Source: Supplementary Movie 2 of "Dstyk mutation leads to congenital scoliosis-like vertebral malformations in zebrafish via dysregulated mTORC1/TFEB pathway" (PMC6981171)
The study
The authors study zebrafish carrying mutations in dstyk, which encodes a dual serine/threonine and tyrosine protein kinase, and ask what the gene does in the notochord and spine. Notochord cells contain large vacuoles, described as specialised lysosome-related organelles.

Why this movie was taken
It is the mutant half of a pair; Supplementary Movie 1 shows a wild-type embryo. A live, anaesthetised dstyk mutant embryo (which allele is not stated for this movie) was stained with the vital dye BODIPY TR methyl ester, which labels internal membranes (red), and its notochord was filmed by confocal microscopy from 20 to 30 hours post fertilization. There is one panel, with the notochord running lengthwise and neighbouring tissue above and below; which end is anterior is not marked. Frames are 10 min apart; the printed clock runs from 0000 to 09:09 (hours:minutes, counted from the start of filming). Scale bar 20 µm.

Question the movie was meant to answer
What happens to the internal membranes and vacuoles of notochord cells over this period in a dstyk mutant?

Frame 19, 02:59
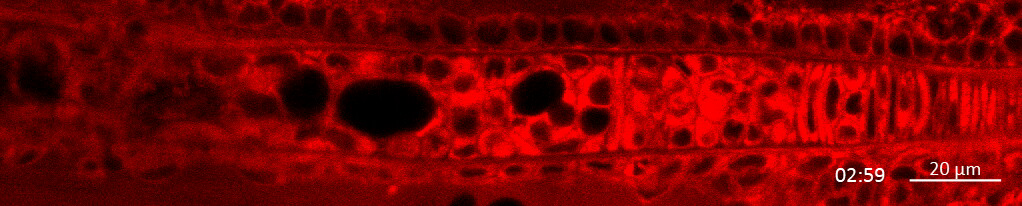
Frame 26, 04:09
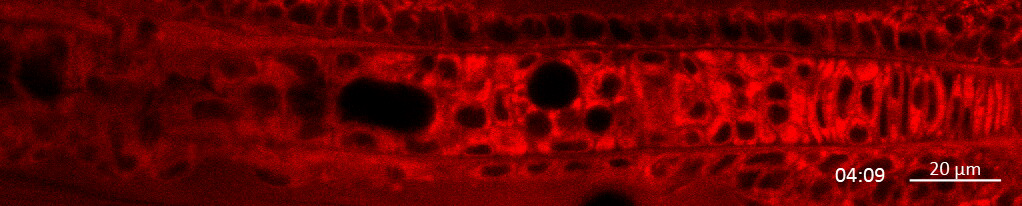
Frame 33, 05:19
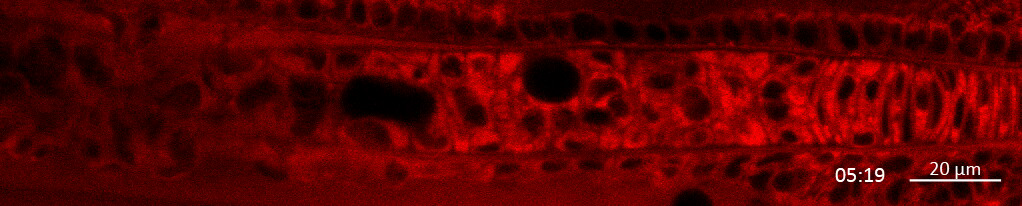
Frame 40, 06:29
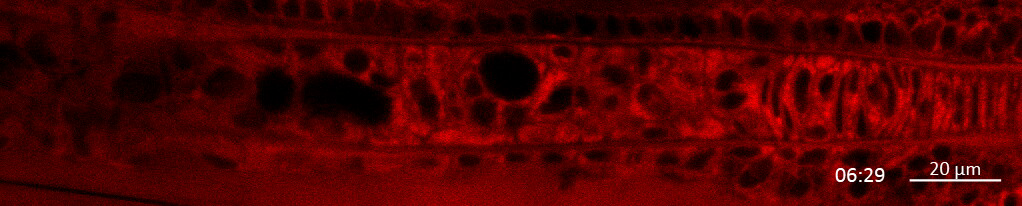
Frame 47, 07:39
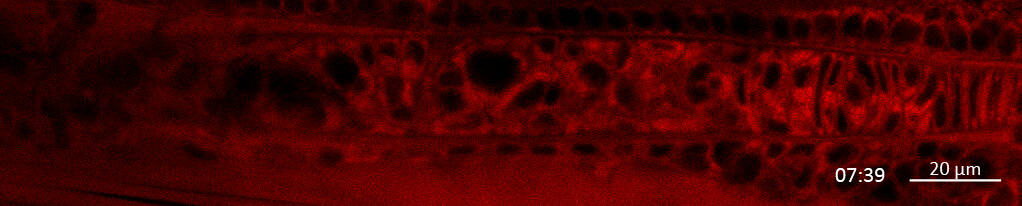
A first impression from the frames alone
Mutant coin cells go from one cell per cross-section to several without inflating, possibly reversing intercalation. Seen: cells that spanned the rod as straight coins bow, slant and become a mosaic of small compartments two or three deep, and the straight front recedes from about 50 to about 100 µm beyond the younger lumen. No large lumen appears in this zone. Known: the coin stack forms by intercalation, and wild-type cells normally leave it as their vacuoles swell. Inference: if several cells now share a cross-section and each keeps its volume, each occupies less axial length, so this zone should shorten or fail to lengthen. Leaving the stack would then be a separate programme from inflation, or a buckling of soft, underfilled cells inside a confining sheath. Vacuole failure could thus cost length twice, through lost swelling and lost stacking.

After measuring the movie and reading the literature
Mutant notochord coin stack loosens without large vacuoles
In one zebrafish embryo lacking dstyk, a tracked stretch of coin-shaped notochord cells bows and breaks into a jumble of small rounded bodies with no large vacuole forming there, but that stretch gets longer rather than shorter, and normal coin cells also bend and partly lose their order.

What could not be tested comes first: there is one mutant movie, one plane, no cell-outline or fate marker. The dye leaves nuclei dark as well as vacuoles, so I cannot count cells per cross-section.

Notochord cells begin as a stack of coins and normally leave it as some swell around a vacuole and others become sheath. The claim was that dstyk-mutant coins leave without swelling and that this repacking costs length.

The loosening is there. Landmarks tracked forward and back agree within 2 px in 8 of 8 cases. The stabilised stack is straight, then bows around dark bodies, slants, and ends as rounded bodies two or three deep. Axial order falls in 5 of 5 segments after frame 16, with no dark body averaging above 17 µm². The straight front recedes from about 51 to 99 µm beyond the younger lumen while tracked tissue keeps its distance. Blur and dimming do not reproduce it. Against it, most of the fall follows two plane jumps near frames 37 and 41, and coins further along lose some order too. The bowing came earlier.

Wild type is not free of it. Coins bow early, and 3 of 3 segments lacking large late lumens drop from about 0.7 to 0.4. Mutant end values run from -0.15 to 0.35 and overlap wild type, so the difference is one of degree in one embryo each.

The length argument fails for the unstacking stretch: it grew from 34.7 to 38.9-40.9 µm with 10 of 10 template sizes. At fixed width, length depends on total volume, not packing. Yet the older mosaic shortened in 10 of 10, so the whole span from lumen to coins barely lengthened (84.2 to 84.4-87.0 µm), while a lumen-bearing wild-type stretch grew from 19.8 to 25.5 µm. Missing swelling explains that as well as packing does.

The simplest account is that normal exit from the stack begins and inflation does not follow. Fate sorting is plausible from wild-type work but untested here; buckling of growing cells is a live rival.

The source paper notes 'irregular arrangement', and its Fig. 4b at 26 hpf shows stacked coins next to small cells two deep. Its dye stills after Torin1 measure vacuole area, not stacking. A second dstyk paper measured compact, irregular packing and short notochords at 48 hpf, blaming mainly cell volume. What remains new is a live view of the stack loosening in one embryo.

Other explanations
1. Buckling of growing soft cells in a confining sheath, no sorting programme: about 17%. For: stretch lengthens, bending graded. Against: wild-type coins also bow. Not separable here.
2. Optical tilt or plane drift producing most of the late change: about 12%. For: plane jumps f36/37 and f40/41 with most index loss afterwards, older lumen leaves focus. Against: bowing earlier, width at bowL steady, identities tracked, distal coins still straight.
3. True reversed intercalation, coins sliding back past each other: about 8%. Predicts single coins losing contact with one rod wall; outlines cannot be followed.
4. Saturation early and dim image late as sole cause: about 3%; simulated blur is insufficient.

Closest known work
Nearest: PMC7012607 (opened). dstyk (spzl) mutants at 48 hpf in 3D: shorter notochord, unchanged vacuolated-cell number, smaller volume, staircase pattern lost for 'more compact and irregular' packing. It attributes length loss mainly to cell volume and cites Navis and Bagnat 2015 (not opened) for compact packing shortening the axis. Same gene and nearly the reader's inference. Left as new: a live, tracked view of the stack loosening at 20-30 hpf in one embryo.
PMC9170247 (opened): wild-type coins become vacuolated or sheath cells from 18-19 hpf over about 8 h, front to back; presumed sheath cells end at the surface. Same exit; no vacuole-failure mutant in passages read.
PMC8327291 (opened): vacuolating cells expand and elongate the notochord; no dstyk stack exit in passages read.
PMC13615686 (opened): vacuolation-front model and progenitor packing; no unstacking without inflation in passages read.

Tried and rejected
Dark-body counts per segment: few bodies, nuclei and vacuoles mixed, no clear trend. Floor-plate mark fp895 jumped between f40 and f44, not used; fp770-fp928 outside the rod went from 158 to 148 px (f20-56) while the rod inside lengthened, so the lengthening is not a scale change. bowR-str970 unreliable at f1-6 (image edge, saturation). Wild-type c945 lost at the edge (r 0.54, f40). Wild-type c815-c860 shortened 10.0 to 6.6 µm (f20-56): a wild-type coin zone also shortens as it loses order, which could favour the reader's length idea, but it lies on a curve near the edge and I do not rely on it. Wild-type lumen areas in a check are underestimated by local normalisation; raw values in a check replace them.

